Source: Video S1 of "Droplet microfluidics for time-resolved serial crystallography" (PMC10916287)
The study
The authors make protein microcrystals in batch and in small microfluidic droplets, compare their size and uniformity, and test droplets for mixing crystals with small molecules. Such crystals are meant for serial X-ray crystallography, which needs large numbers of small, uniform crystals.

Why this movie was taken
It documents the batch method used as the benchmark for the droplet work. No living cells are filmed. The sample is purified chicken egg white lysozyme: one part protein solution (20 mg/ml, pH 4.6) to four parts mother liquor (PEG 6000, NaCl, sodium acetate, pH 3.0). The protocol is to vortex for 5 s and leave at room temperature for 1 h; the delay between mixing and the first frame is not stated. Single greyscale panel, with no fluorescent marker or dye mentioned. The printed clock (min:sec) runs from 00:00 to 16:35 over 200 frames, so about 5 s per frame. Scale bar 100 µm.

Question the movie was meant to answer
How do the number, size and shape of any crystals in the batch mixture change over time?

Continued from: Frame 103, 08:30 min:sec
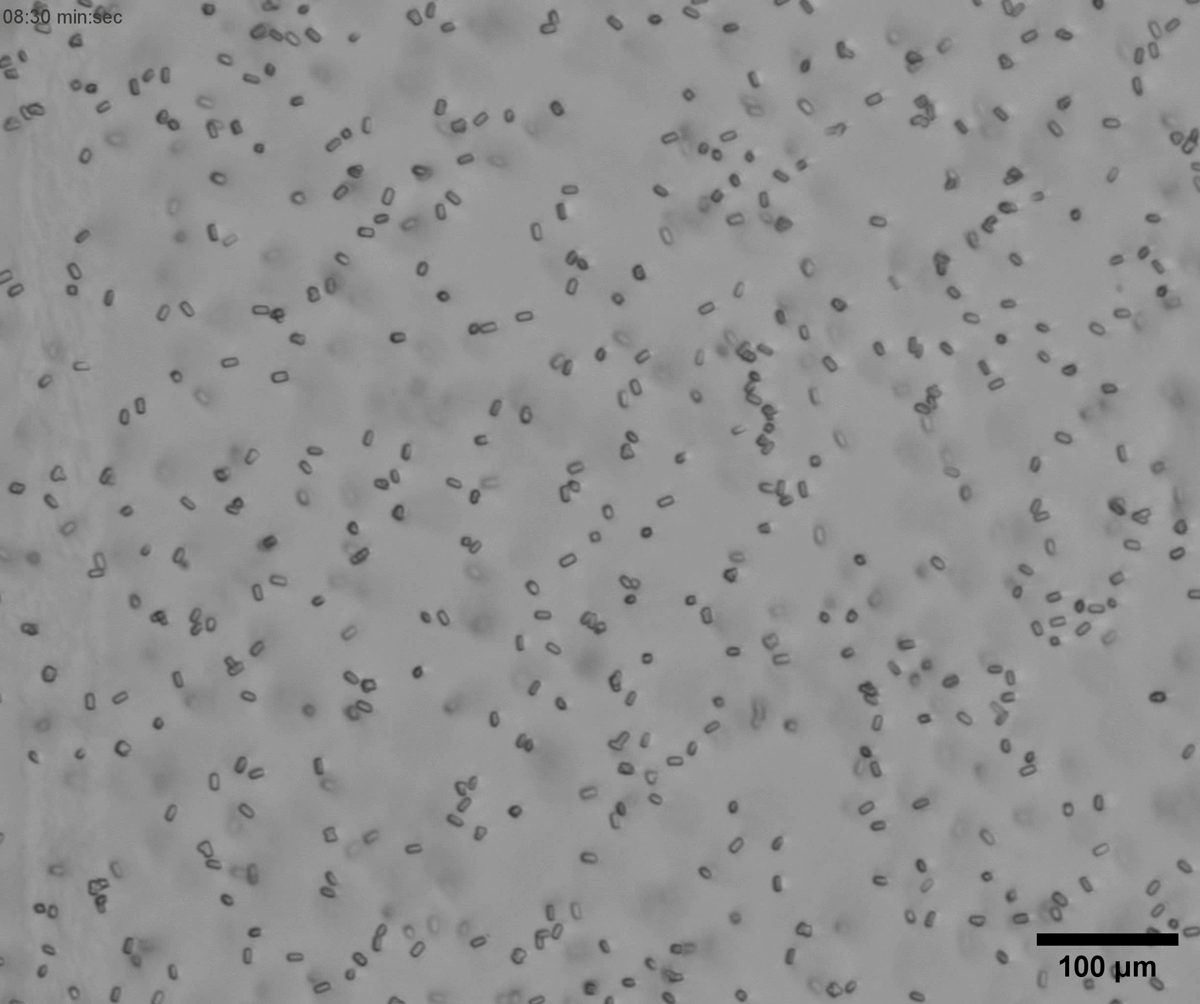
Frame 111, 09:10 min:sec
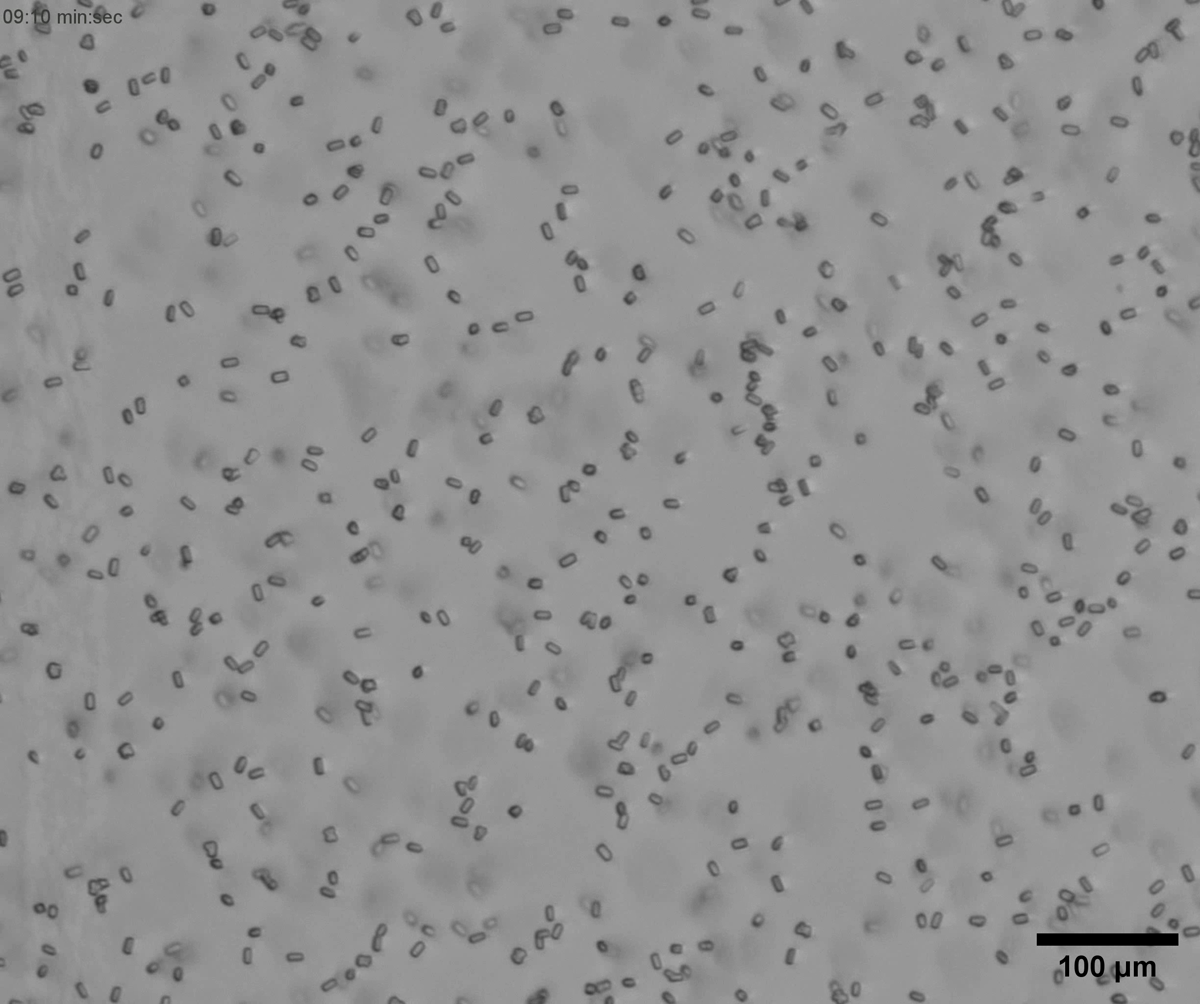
Slow flow is now packing drifting crystals against stuck ones, so local crowding grows by transport while lysozyme deposition is too slow to see on any one rod. In one row, two trailing rods close up behind fixed crystals into a tight curved group. Blurred crystals beside a long fixed chain drift into it and sharpen as part of a denser clump. This supports fixed crystals acting as obstacles to low-riding movers.

Packing is not one-way: one overlapping pair opens as a rod drifts off, and a dark clump resolves into distinct crystals. Contacts are therefore often loose, although bonding within the tighter groups cannot be excluded.

Movers typically travel about 5–13 µm in the usual common direction, while isolated fixed rods lengthen by a little under 0.2 µm on average over 40 seconds. Protein is thus still feeding existing faces. The open area just beyond the chain gains no crop of tiny specks, so renewed nucleation remains undetectable. Crowding near obstacles thus makes local counts a poor guide to how many crystals the batch nucleated.

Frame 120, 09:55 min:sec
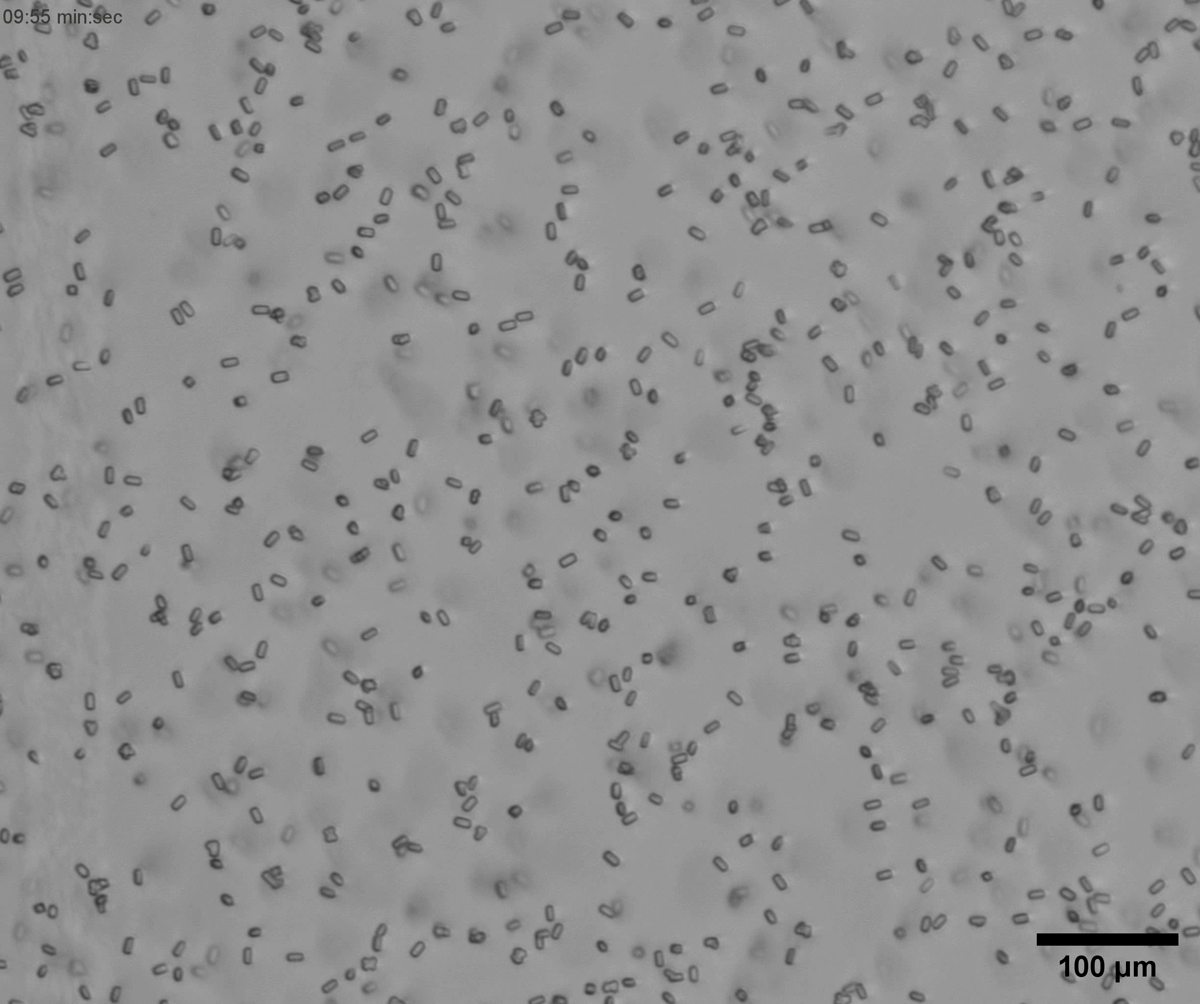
Lysozyme crystals already formed are still being delivered and reshuffled, and they are still growing slowly: isolated fixed rods gain about 0.2 µm on average over 45 seconds. Contacts form and break in the same interval. One drifting rod comes up against a fixed one and stays there as a T-shaped pair, and three loose rods close into a compact cluster. Meanwhile, a touching pair gradually opens into two separate rods, so that contact was not a rigid intergrowth.

Height above the floor probably decides which crystals are caught. One dark, blurred crystal slides across a stationary rod and continues beyond it, still out of focus. Another blurred crystal drifts onto a fixed rod and remains overlapping it, though overlap alone does not prove contact. Sharp movers travel mostly about 5–14 µm in the usual direction.

The open area beyond the long fixed chain still gains no crop of tiny specks. Dissolved protein is therefore probably too dilute for detectable nucleation, yet still concentrated enough to add to existing faces.

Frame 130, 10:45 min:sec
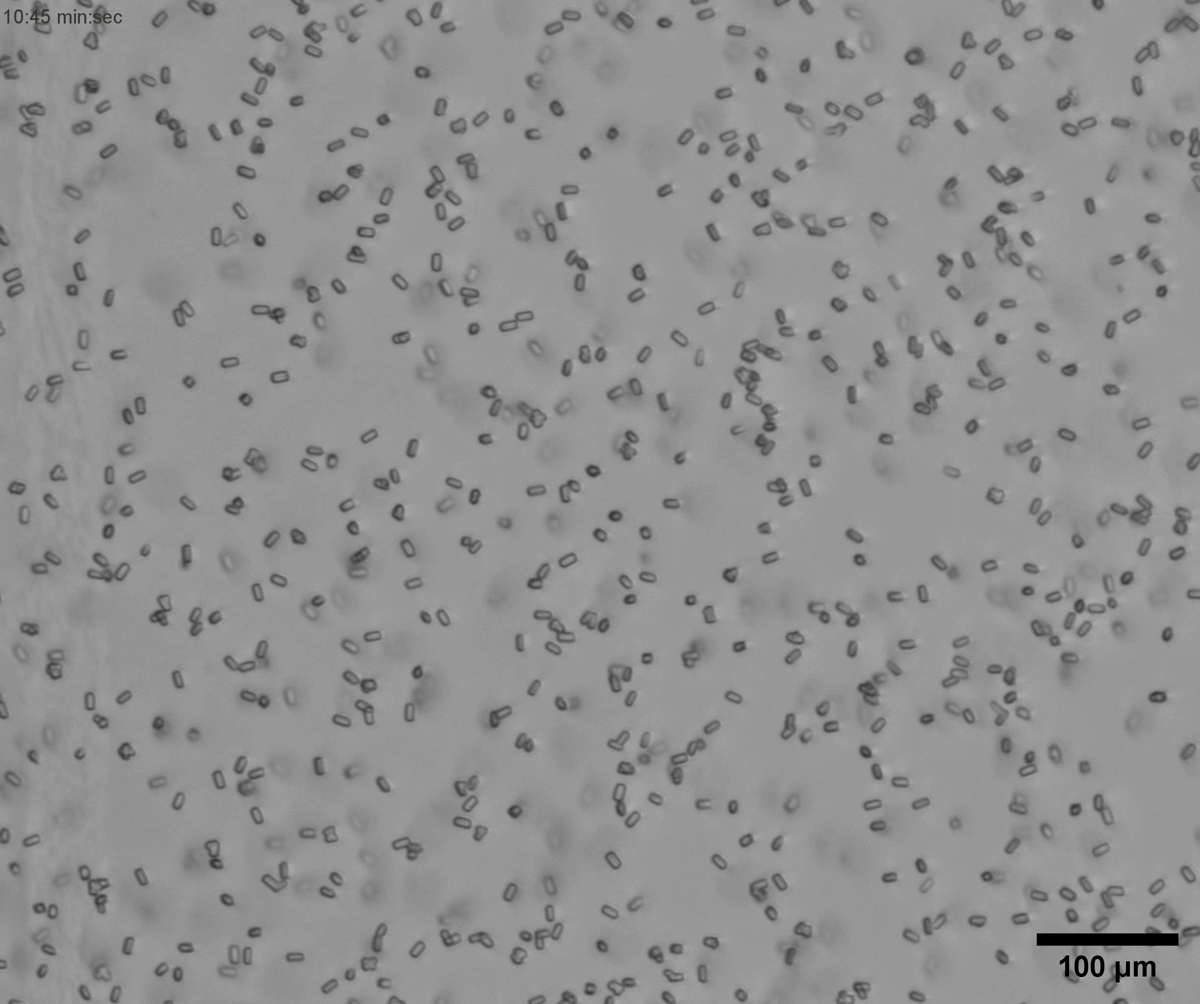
Delivery of existing crystals still dominates, while lysozyme deposition continues almost unseen: isolated rods stuck to the floor lengthen by about 0.2 µm on average over 50 seconds, well below what one rod would show. The clearest arrival begins as a dark, structureless blur. Over about 17 µm of drift in the usual direction, it becomes a sharp, full-sized rod. Such rapid sharpening fits a finished crystal sinking into focus, not one growing from a new nucleus.

Movers also pack beside a compact, stationary crystal, closing the gap to form a crowded row. Elsewhere, a tight clump opens into three distinct crystals as one drifts clear, so at least that contact was loose. A dark, overlapping clump likewise spreads into separate rods, while a blurred crystal moves over a stationary pair and makes it look like one mass.

Blurs persist throughout the field, so suspended crystals are still available to settle. The clear area beyond the long chain gains no crop of tiny specks, leaving renewed nucleation undetected.

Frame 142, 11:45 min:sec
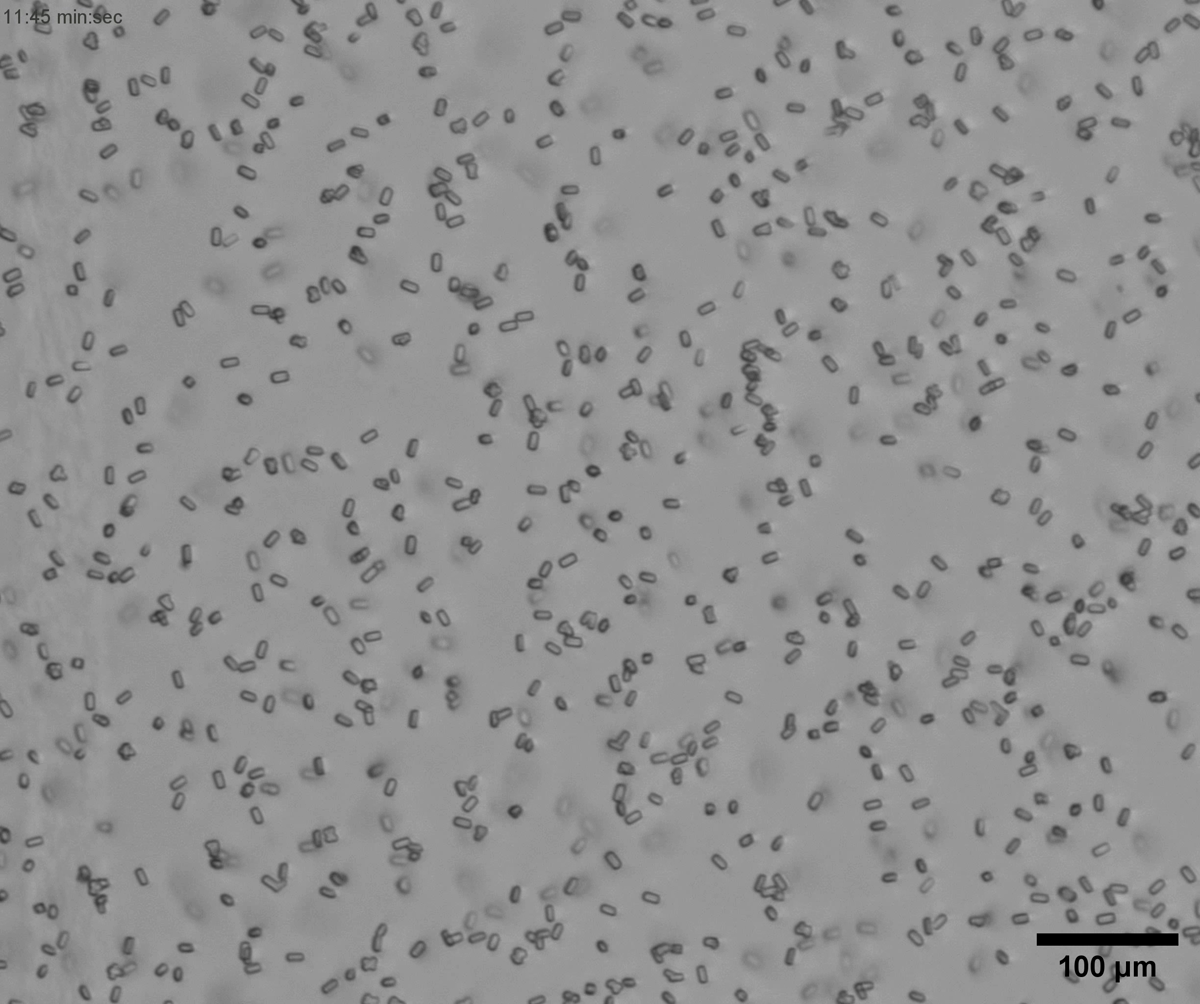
Lysozyme crystals are still being delivered and sorted, and isolated fixed rods still lengthen slowly, by about 0.2 µm on average over 60 seconds. The open area beyond the long chain does gain an object, but it enters as a broad blur. It travels roughly 25 µm in the usual direction and tightens into a nearly full-sized crystal beside a pale, stationary one. This is a finished crystal sinking toward focus, not a new nucleus. It outpaces many sharp movers, as expected if liquid flows faster above the floor than next to it, though one crystal cannot establish that.

Alignment can also mimic growth: two neighbouring rods close up until they look like one unusually long crystal, with a crossband where they probably overlap. Elsewhere, blurred crystals sharpen beside a fixed rod as a dense cluster, and drifting rods extend a loose row. No crop of tiny specks appears, so settling and transport still explain the changing local counts, while the remaining dissolved protein goes into crystals that already exist.

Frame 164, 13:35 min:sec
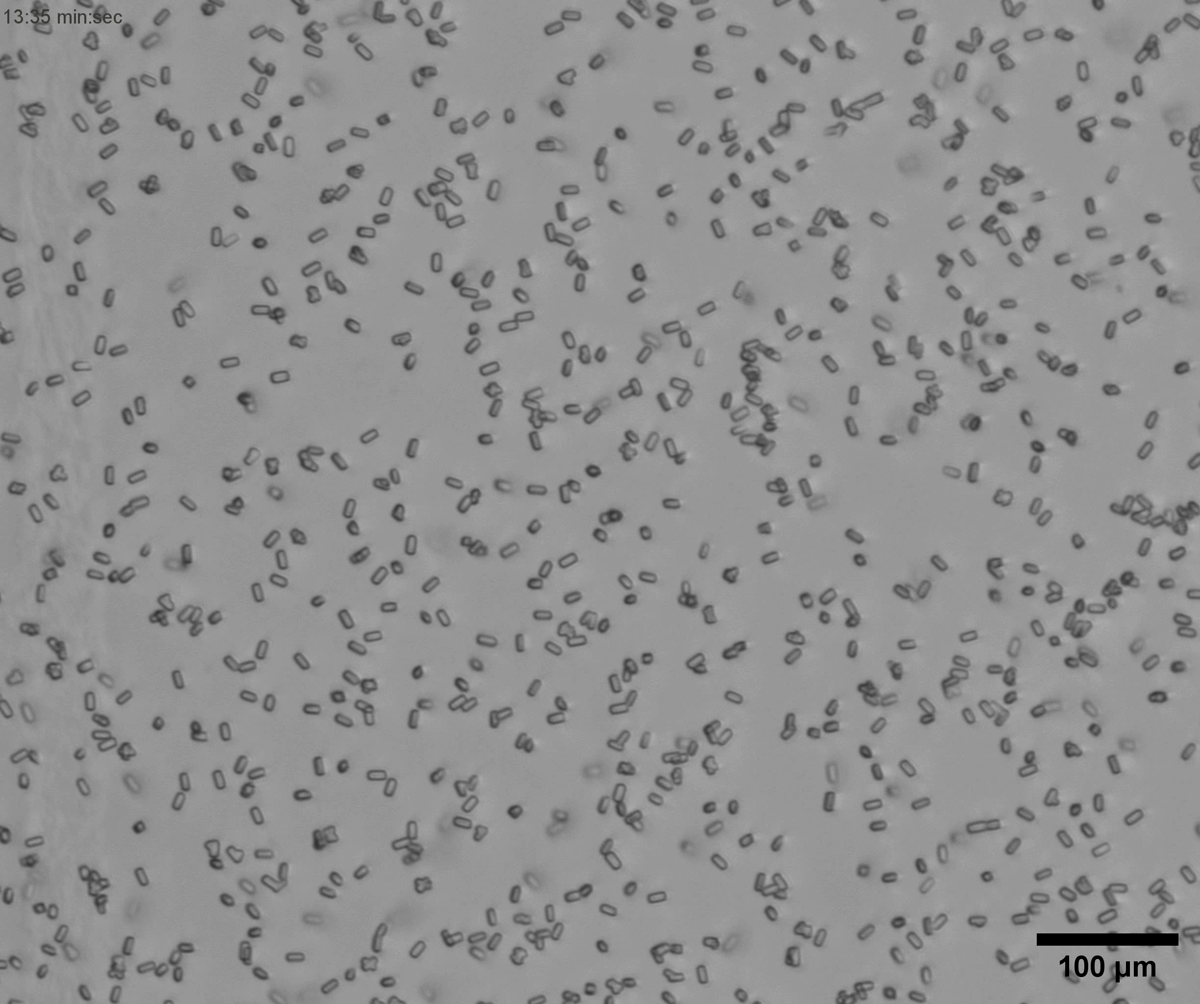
The reservoir of suspended lysozyme crystals is running down as more of them reach the floor. The broad shadows that filled the liquid at 11:45 are much fewer, while sharp, full-sized rods are more numerous. The crystal last seen sinking toward a pale, stationary one crosses over it, sharpens into a rod on the far side and then almost stops. This shows the transition from settling to near-immobility, probably through floor contact or adhesion. Supply from above should therefore dwindle, although a few blurs remain.

Other arrivals sharpen beside the long chain and thicken it, and incoming crystals join a nearby dense group into a more continuous row. A few unusually long outlines appear where rods have moved together, probably end to end, so they are not evidence of growth. Real growth goes on, slowly: isolated fixed rods lengthen by about 0.4 µm over 110 seconds, near 0.2 µm per minute, against about 1 µm per minute between 02:05 and 04:10. Most rods are now about 12–15 µm long, and open areas gain no crop of tiny specks. Crystal size has thus not reached a plateau, so the solution is still supersaturated, though probably much less than at the start; the concentration itself is not visible.

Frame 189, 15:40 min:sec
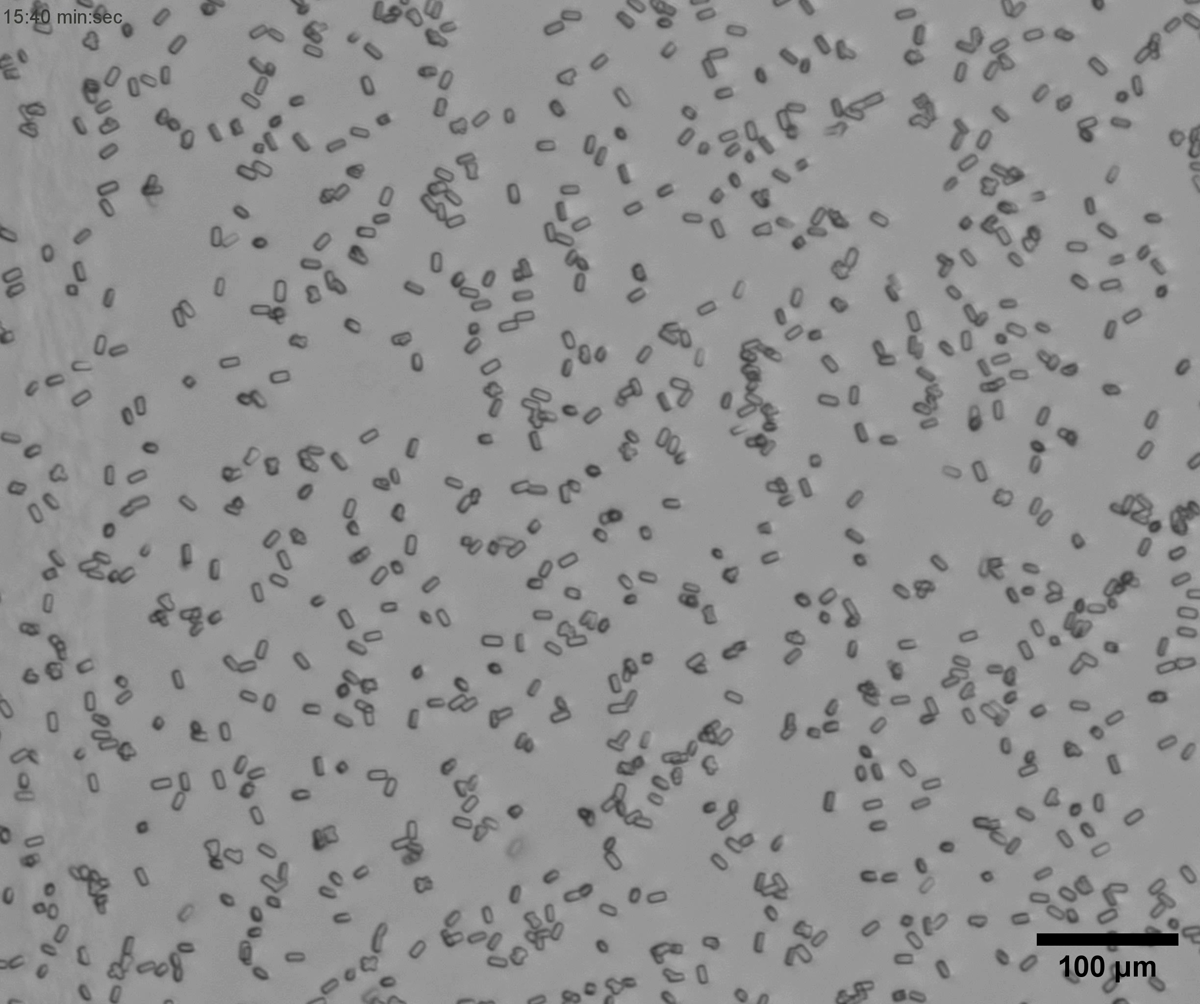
The lysozyme batch is approaching a settled state: nearly all visible crystals have sunk to the floor, and the supply from above is almost exhausted. The blurs still present at 13:35 sharpen into full-sized rods, leaving very few out of focus. One blurred crystal beyond the long chain drifts about 20 µm, sharpens and stays put for roughly the last 40 seconds. Most rearrangement comes early in the interval, and late movement is limited to a few stragglers. This slowing fits crystals adhering or resting in near-still liquid at the floor, though weaker flow could contribute.

One long outline becomes an angled, crowded group, supporting my view that rods had lined up rather than grown together. Settling is nearly over, but growth is not: isolated fixed rods lengthen by about 0.4 µm over 125 seconds, while their sides thicken by only about 0.1–0.2 µm. Molecules therefore still attach faster at the ends, and the rods, now mostly 12–15 µm long, keep becoming more slender. Open areas gain no crop of tiny specks. Dissolved protein thus remains above its solubility limit, but probably too dilute to nucleate often.

